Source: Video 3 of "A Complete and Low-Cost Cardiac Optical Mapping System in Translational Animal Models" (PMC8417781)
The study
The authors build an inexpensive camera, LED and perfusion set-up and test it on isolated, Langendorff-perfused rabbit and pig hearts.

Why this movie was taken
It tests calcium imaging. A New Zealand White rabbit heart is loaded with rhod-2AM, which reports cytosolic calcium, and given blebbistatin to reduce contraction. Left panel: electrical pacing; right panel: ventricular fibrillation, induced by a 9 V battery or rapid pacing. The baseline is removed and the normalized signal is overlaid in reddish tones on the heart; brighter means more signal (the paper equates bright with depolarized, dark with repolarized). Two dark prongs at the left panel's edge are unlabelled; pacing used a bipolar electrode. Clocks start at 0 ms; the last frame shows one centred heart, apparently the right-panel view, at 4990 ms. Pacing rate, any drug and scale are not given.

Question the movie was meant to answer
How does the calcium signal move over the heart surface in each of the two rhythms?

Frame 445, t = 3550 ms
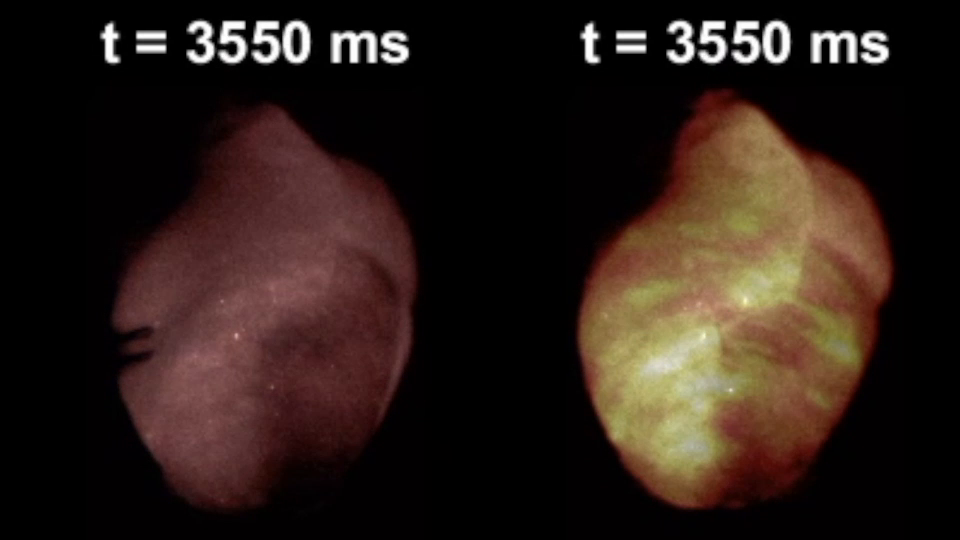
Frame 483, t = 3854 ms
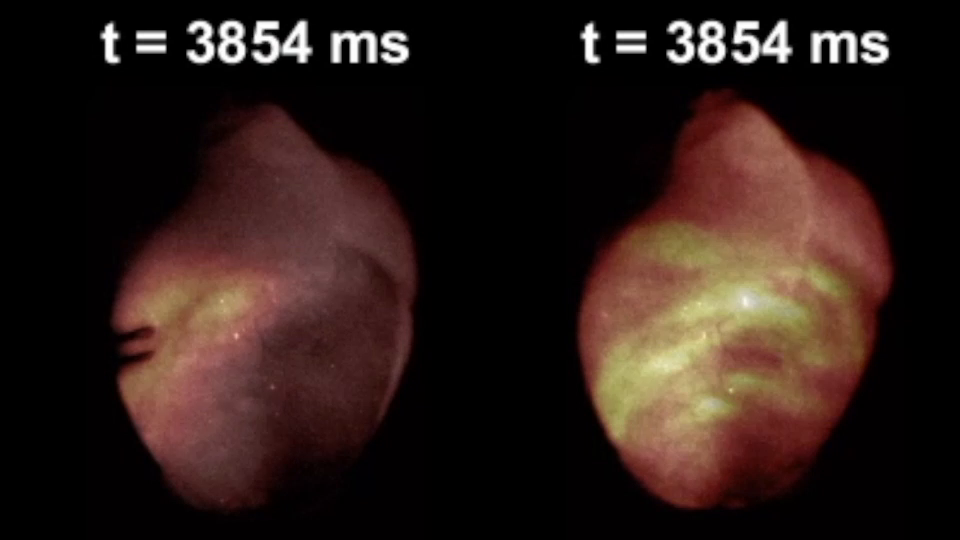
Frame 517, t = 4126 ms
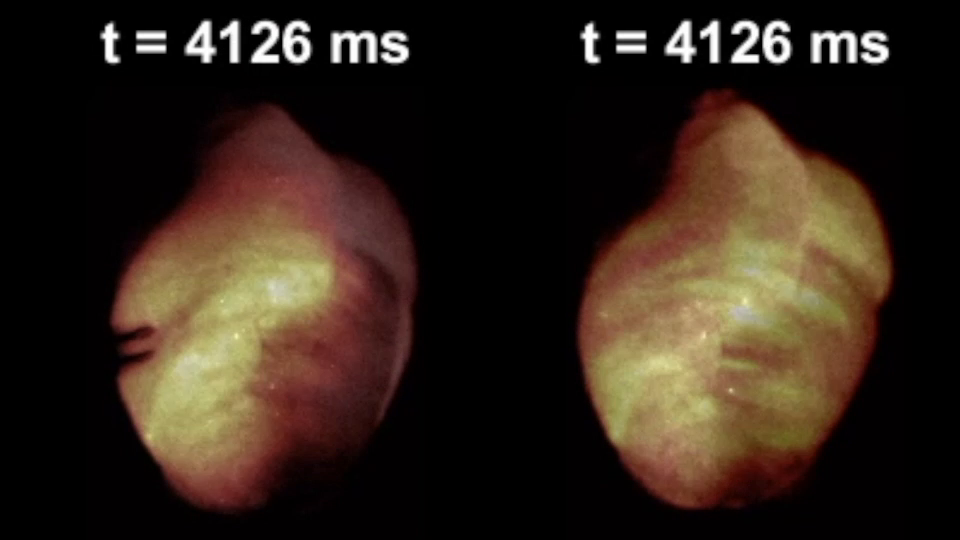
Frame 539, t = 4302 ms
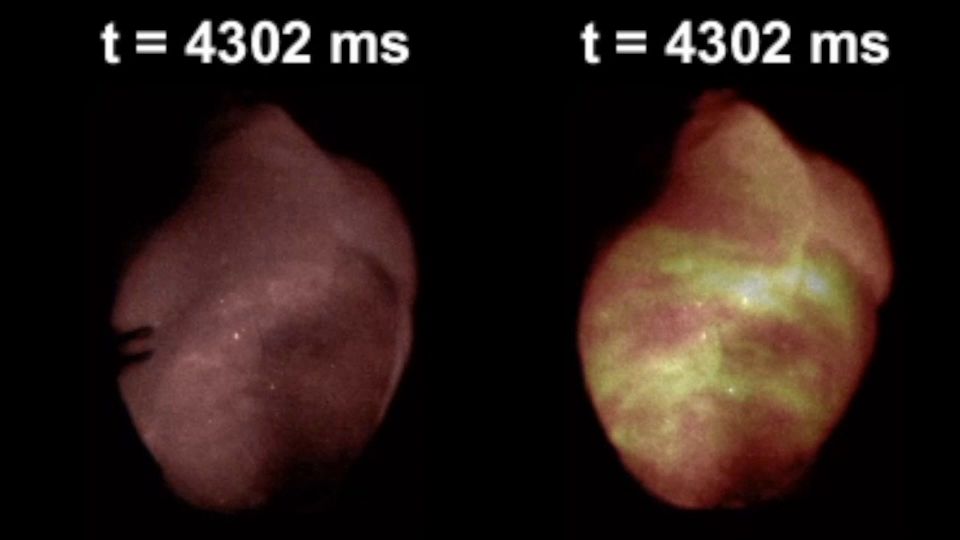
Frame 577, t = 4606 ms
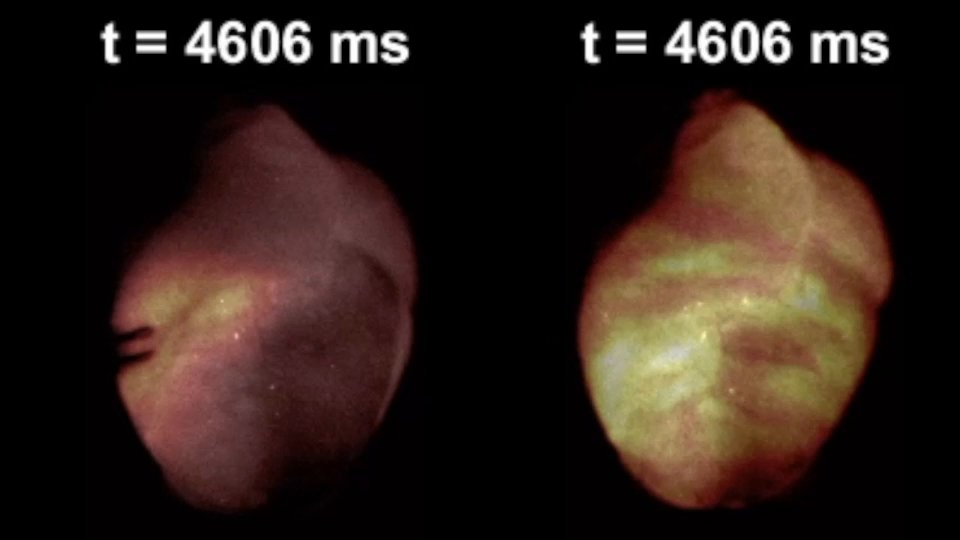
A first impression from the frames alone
The paced front seems to stall at mid-ventricle, then the far half rises diffusely in reproducible patches. Seen: I folded the beats on the 250.6 ms cycle from the summary and ordered the frames by phase. The front grows from a spot at the prongs (3838 ms, phase about 79) through streaks (4846 and 2846 ms, about 85 and 89) to the whole electrode half (606, 1358, 2110 and 2862 ms, about 105). Some 11 ms later (4126 and 4878 ms, about 116) the bright edge lies in nearly the same place. Beyond it the far half is a diffuse haze with streaks and small patches, not a sharp moving front. The patches look alike in those two beats, so noise is unlikely. Inference: excitation may slow at an interventricular groove, or reach the far half from deeper muscle, septum or Purkinje fibres, giving near-simultaneous surface arrival. Caution: the far half is dim at rest, and the edge partly follows that brightness step, so a normal front could look stalled.

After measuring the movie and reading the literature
Heart wave's apparent mid-heart pause is a brightness effect
In one paced rabbit heart the calcium wave seems to hesitate half-way before the far side blushes, but once each spot is scaled to its own range the wave moved on in all 20 beats, and the hesitation is reproduced by the far side simply being dimmer.

A rabbit heart loaded with calcium dye is paced from two prongs over the right ventricle. The first reader saw the bright front reach mid-heart and hesitate, and then the left ventricle redden diffusely in repeatable patches. Raw frames do look like that. Is the wave pausing, or only its display?

What could not be tested comes first. There is one heart, no raw recording, and no electrode below the surface, so depth contributions and the cause of any small slowing stay open.

The paper's resting image shows a bright right and a dark left ventricle, with the step where the front seems to stop. The movie paints its signal over that anatomy. I scaled each pixel to its own range and followed the front beat by beat. Over one 16 ms frame step at the border the normalised front moved on in 20 of 20 beats on 4 of 4 transects. Even the displayed edge nearly stopped in only 5 of 20 beats on one transect and none on the other three, so the hesitation is uneven to begin with.

The decisive test used held-out beats. A constant-speed wave fitted to 11 beats, painted with each pixel's own resting and peak colours, predicted the displayed edge in the other 10 beats within 2 blocks at 28 of 28 points, including the lower row where the edge sticks at 31-32. On a uniformly bright heart the same wave shows no hesitation. Brightness plus steady propagation is therefore sufficient. It is not a complete description: signal just entering the left ventricle at 45 ms is predicted poorly (R2 0.32), rising to 0.92-0.95 by 56-61 ms.

The reader was right that the far-half detail is not noise (split-half correlation up to 0.98). Late detail follows peak amplitude; at 50-55 ms it does not follow resting brightness, and the front itself is slightly scalloped. Why is untested.

Against my reading, red-channel slowness rises 1.3-1.6-fold at the border. Green agrees in the upper rows but not the lower ones, and similar or greater slowness lies beside the electrode. A planted 10 ms stall would read 2.50 ms per block against 1.03 observed, so a stall of that size is excluded and mild slowing is not.

In the other two movies no full stall appears, though one transect of the rabbit voltage movie has a slow-then-jump front at a notch. The paper reports no such event and shows no calcium activation map. Optical blur of epicardially paced fronts is known.

Verdict: the appearance is partly real, the stall is a display effect, and nothing biological is established as new.

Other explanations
1. Modest real slowing near the RV/LV border (20-25%; compatible with the main account). For: red slowness 0.65-0.77 before, 0.91-1.03 at, 0.81 ms/block after the step. Against: green in lower rows does not rise at the step (rows 68-78: 0.72, 0.78, 0.55; rows 80-88: 0.55, 0.41, 0.39), though green does rise in the upper rows (0.92, 1.18, 1.37). Slowness as high occurs away from the border (red median 1.46 below the electrode). Light bleed from bright RV not tested.
2. True stall of about 10 ms or more (below 2%). A planted 10 ms delay reads 2.50 ms/block against 1.03 observed; 0 of 20 beats pause.
3. Deep, septal or Purkinje delivery giving near-simultaneous LV arrival (about 3%). Against: LV arrival sweeps from about 45 to 65 ms, no detached patch, no longer rise (weak test). Surface imaging alone cannot exclude depth contribution; endocardial recording or pacing from both sides cannot be run here.
4. Noise or compression (below 2%): split-half up to 0.98.
5. Patches are only resting texture: refuted at 50-55 ms (r 0.03-0.09 with baseline), but peak amplitude explains much later (r 0.62 at 61, 0.94 at 66 ms).

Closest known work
Nearest: PMC4400155 (opened, passages): rabbit LV voltage mapping under epicardial pacing, optical upstroke blurred by depth (6.09 ms) and lateral scatter (8.16 ms). Same: blurred paced front. Differs: near-infrared voltage dye, no RV/LV border.
PMC6798176 (opened, passages): mouse, anisotropic spread under point pacing, optical upstroke tracking conduction. Differs: species, voltage.
PMC5655020 (opened, passages): rabbit rhod-2 and voltage, anterior RV/LV view, base or apex pacing; normalised snapshots. Differs: alternans, not border timing.
PMC5327492 (opened, passages): same group's earlier system; normalised voltage front after point pacing in pig.
Two searches on the groove/junction and one on fingered fronts found no direct match (titles and abstracts only).
Left as new: nothing biological established; only the demonstration that this movie's display mimics a stall.

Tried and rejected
- Arrival-time plateaus and 3-5 ms rises near 50-55 ms coincide with sampling clusters (49.7, 55.0 ms): treated as sampling effects.
- Rise duration as a stall test: weak, since 5.3 ms sampling and unknown smoothing limit it. Red medians 11.5 RV, 10.4 border, 9.4 LV.
- First forward model used the same beats for fit and test and a cubic that could hide slowing; replaced by the held-out constant-speed test.
- A check's second half failed with a script error; its per-beat counts are valid, the models were rerun in a check.
- Red and green half-levels differ by 4.3 ms, so both are reported.
- No speed in cm/s: Fig 4A has no scale bar. Dim LV apex and atrial appendage excluded.

